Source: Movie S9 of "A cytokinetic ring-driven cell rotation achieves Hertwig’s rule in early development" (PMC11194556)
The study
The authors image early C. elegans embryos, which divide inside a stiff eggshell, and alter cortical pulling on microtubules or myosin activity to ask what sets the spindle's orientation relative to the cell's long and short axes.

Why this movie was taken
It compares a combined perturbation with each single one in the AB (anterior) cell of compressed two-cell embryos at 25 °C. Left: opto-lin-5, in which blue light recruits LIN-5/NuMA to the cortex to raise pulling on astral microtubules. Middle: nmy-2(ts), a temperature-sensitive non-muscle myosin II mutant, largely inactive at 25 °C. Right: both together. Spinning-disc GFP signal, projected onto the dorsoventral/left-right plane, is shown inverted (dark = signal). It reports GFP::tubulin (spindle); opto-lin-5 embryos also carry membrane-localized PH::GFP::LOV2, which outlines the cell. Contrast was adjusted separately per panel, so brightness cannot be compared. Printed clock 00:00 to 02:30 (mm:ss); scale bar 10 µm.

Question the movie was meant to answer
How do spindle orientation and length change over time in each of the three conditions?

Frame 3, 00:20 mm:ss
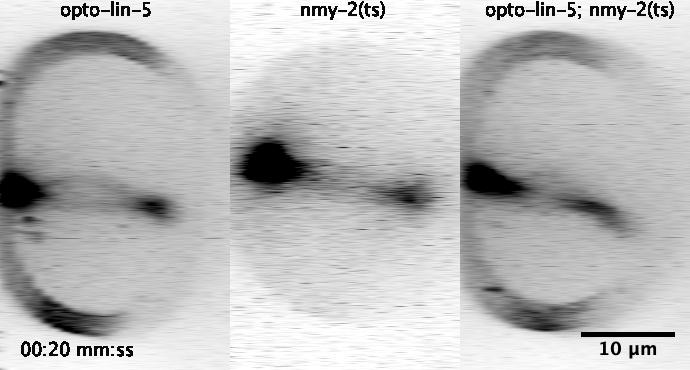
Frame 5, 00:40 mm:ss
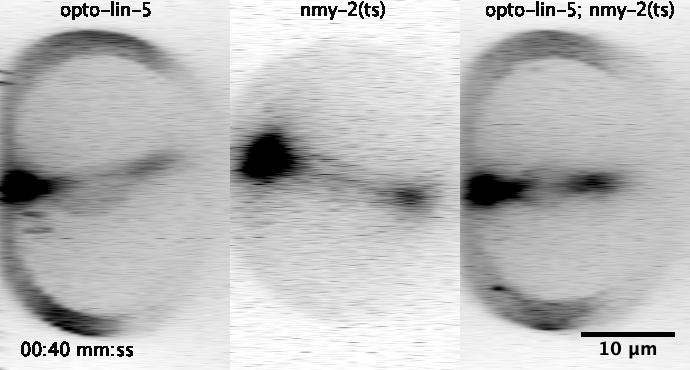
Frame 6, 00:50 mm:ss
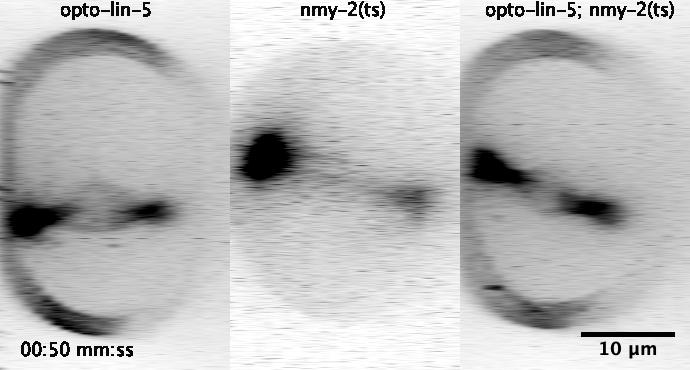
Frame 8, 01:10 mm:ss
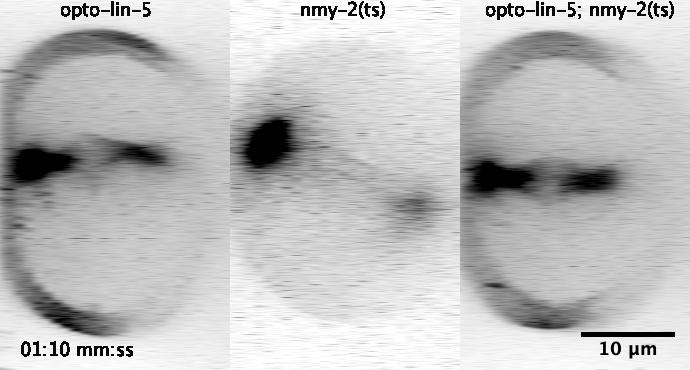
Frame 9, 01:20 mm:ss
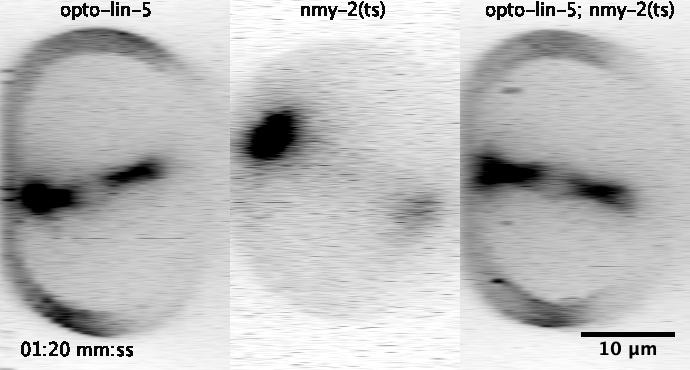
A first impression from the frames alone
Both LIN-5-recruited spindles beat at roughly 30 s, and the lasting turn begins as one pole makes a stroke the other does not follow. Seen: in opto-lin-5 the nearer pole reaches the same side of the long axis at 00:50 and 01:20, returning by 01:10 and 01:40. Its outward stroke takes about 10 s and its return about 20 s, like a sawtooth. In the double the largest tilts fall at 00:20, 00:50 and 01:20, with shrinking size after 00:50. At 01:50, when another stroke would be due in opto-lin-5, the deeper pole travels about 4-5 µm to that side while the nearer pole stays on the other side, and the spindle never swings back. Inference: the lasting reorientation may be an oscillation stroke that became uncoupled between the asters as anaphase elongation took over, so the beat could choose when and which way the spindle turns. The 10 s sampling makes the period provisional and aliasing is possible.

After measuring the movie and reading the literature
One rocking spindle went quiet before turning
Extra pulling makes the spindle rock by a few micrometres, but a regular 30-second beat could not be shown, and in one of two embryos that turned the rocking had stopped for about a minute beforehand, so a rocking stroke is not always what starts the turn.

What could not be tested comes first. Whether rocking phase sets the time or direction of the turn needs many embryos sampled at 1-2 s; the files give two turning opto-lin-5 embryos at 8 and 10 s. Cause is not tested in these movies.

With LIN-5 recruited to the cortex the AB spindle lies across the short axis and is thrown from side to side. This is real: before the turn, pole SD reaches 2.1-2.5 µm in S6 and 2.3-2.4 µm in S9 (frames 6-11), against 0.6 µm in one control, 0.3 µm in a 25 °C control and in nmy-2(ts), and 0.14 µm in lin-5(RNAi). The double's tilts at 00:20, 00:50 and 01:20, and their decline, are confirmed. The opto-lin-5 near pole peaks at 00:50 and weakly at 01:20, but is still for the first 40 s.

A 30 s beat is not established. Best fits are 31-35 s per pole, none better than shuffled frames, while noise alone gives a median of 33 s. The test finds a clean simulated beat but would miss a noisy one. The nearest support is a joint fit in the double, p=0.06.

At 01:50 the deep pole does travel about 4.5 µm while the near pole does not follow, and tilt rises from 1 to 28 degrees. That is the start of the turn. In S9 it follows rocking directly, which leaves the first reader's idea open for that embryo. In S6, rocking falls to 0.5-0.6 µm SD for about 64 s before the turn. So 1 of 2 embryos turns without a preceding large stroke: a stroke is not always required. The double rocks by up to 22 degrees and does not turn, and in Fig. 2G all 11 stay near the short axis.

The authors attribute the turn to the cytokinetic ring rotating the whole cell; Fig. 3 shows ring and spindle angles changing together in embryos without opto-lin-5. In S6 a membrane-outline gap shifts as the spindle turns; that it marks the ring is my inference, and S9 shows none clearly.

Part of the mismatch between poles may be scan timing: tilt follows midpoint velocity with the same sign in 3 of 3 rocking embryos, significantly in 2, but re-timing barely helps in the S9 opto-lin-5 panel. A real lag is possible.

Direction is mostly one-sided at 20 °C and about even at 25 °C, counted by eye.

The rocking is already in the paper as transverse pole fluctuations (Fig. S2). What is left is whether it has a period, and whether quieting before the turn is the rule.

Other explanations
1. Stroke-to-turn handoff, phase setting time or direction. For: S9 opto panel, 1 of 2 embryos, turn follows 10 s after the 01:40 excursion and rocking had not died down. Against: S6, 1 of 2. Not excluded as an occasional influence on the starting tilt. Direction: by eye about 13 of 15 traces end from one side in Fig. 2C, which argues against phase choosing it; about 6 to 4 at 25 °C in Fig. S4A, which does not. Probability as a general rule 0.1.
2. Scan-time offset between poles. The poles lie about 10 slices apart in a 26-slice stack every 8-10 s. Tilt against midpoint velocity has negative slope in 3 of 3 rocking embryos (-4.9, -8.3, -4.0 s), significant in 2 of 3 (p=0.13, 0.02, 0.03; 0.12 for S6 frames 1-12). Re-timing the deep pole raises near-deep correlation 0.74 to 0.77 (opto, negligible), 0.36 to 0.83, 0.73 to 0.86. Scan direction and slice exposure are not stated, so a real lag remains possible. It cannot make a 28-71 degree turn. Probability of some contribution 0.5.
3. Regular 30-35 s oscillator. For: similar best periods, double joint p=0.06, S6 early tilt 35 s p=0.05/0.08. Against: none passes both nulls in the active phase. Probability 0.35.
4. Stage or focus drift. Outline stays still while poles move. Below 0.03.

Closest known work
Nearest: PMC11194556 (source, passages and figures opened). Same: rocking reported as pole fluctuations with variance; turn assigned to the ring. Left as new: only the quiet interval in S6 (1 of 2 turning embryos) and the loose 30-40 s timing, neither established.
PMC6214656 (passages opened): same LIN-5 tool; excessive centrosome rocking in the zygote; a perpendicular spindle turned back in cytokinesis, possibly through geometric constraint. Differs: zygote, no phase question.
PMC11297845 (passages opened): relaxation-shaped and noise-driven irregular pole oscillations from cortical pullers. Differs: theory and Xenopus.
PMC7394549 (passages opened): handed flows in AB cytokinesis; bears on direction only.
PMC2924899: abstract only. PMC13448692: searched for oscillation terms, nothing relevant.

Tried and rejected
Single-sinusoid fits with shuffle and AR(1) nulls: no S9 rocking trace significant. Nominal hits that cut against using p alone: S6 quiet phase deep pole 36 s (0.03/0.03), S4 midpoint 39 s (0.04/0.01), S7 tilt 39 s (0.08/0.02), nmy-2(ts) deep pole 120 s (0.01/0.02, drift); uncorrected for many tests. The quiet S6 phase thus still has small motion of 30-36 s best period, so damping rather than a full stop is what is seen. Joint fit with free scan offset: 32-34 s in S9, not significant. Step skew as a sawtooth test: mixed sign, near pole +0.53, +0.24, -0.45. Outline kymograph: gap in S6, none clear in S9. S5: not trackable. S4 and S7 SDs in a check (deep 0.97, 0.48) included the start of the turn and were replaced by earlier windows. A check gave no output, rerun as 28. S6 deep-pole tracking fails from frame 21, so that turn is read from images.

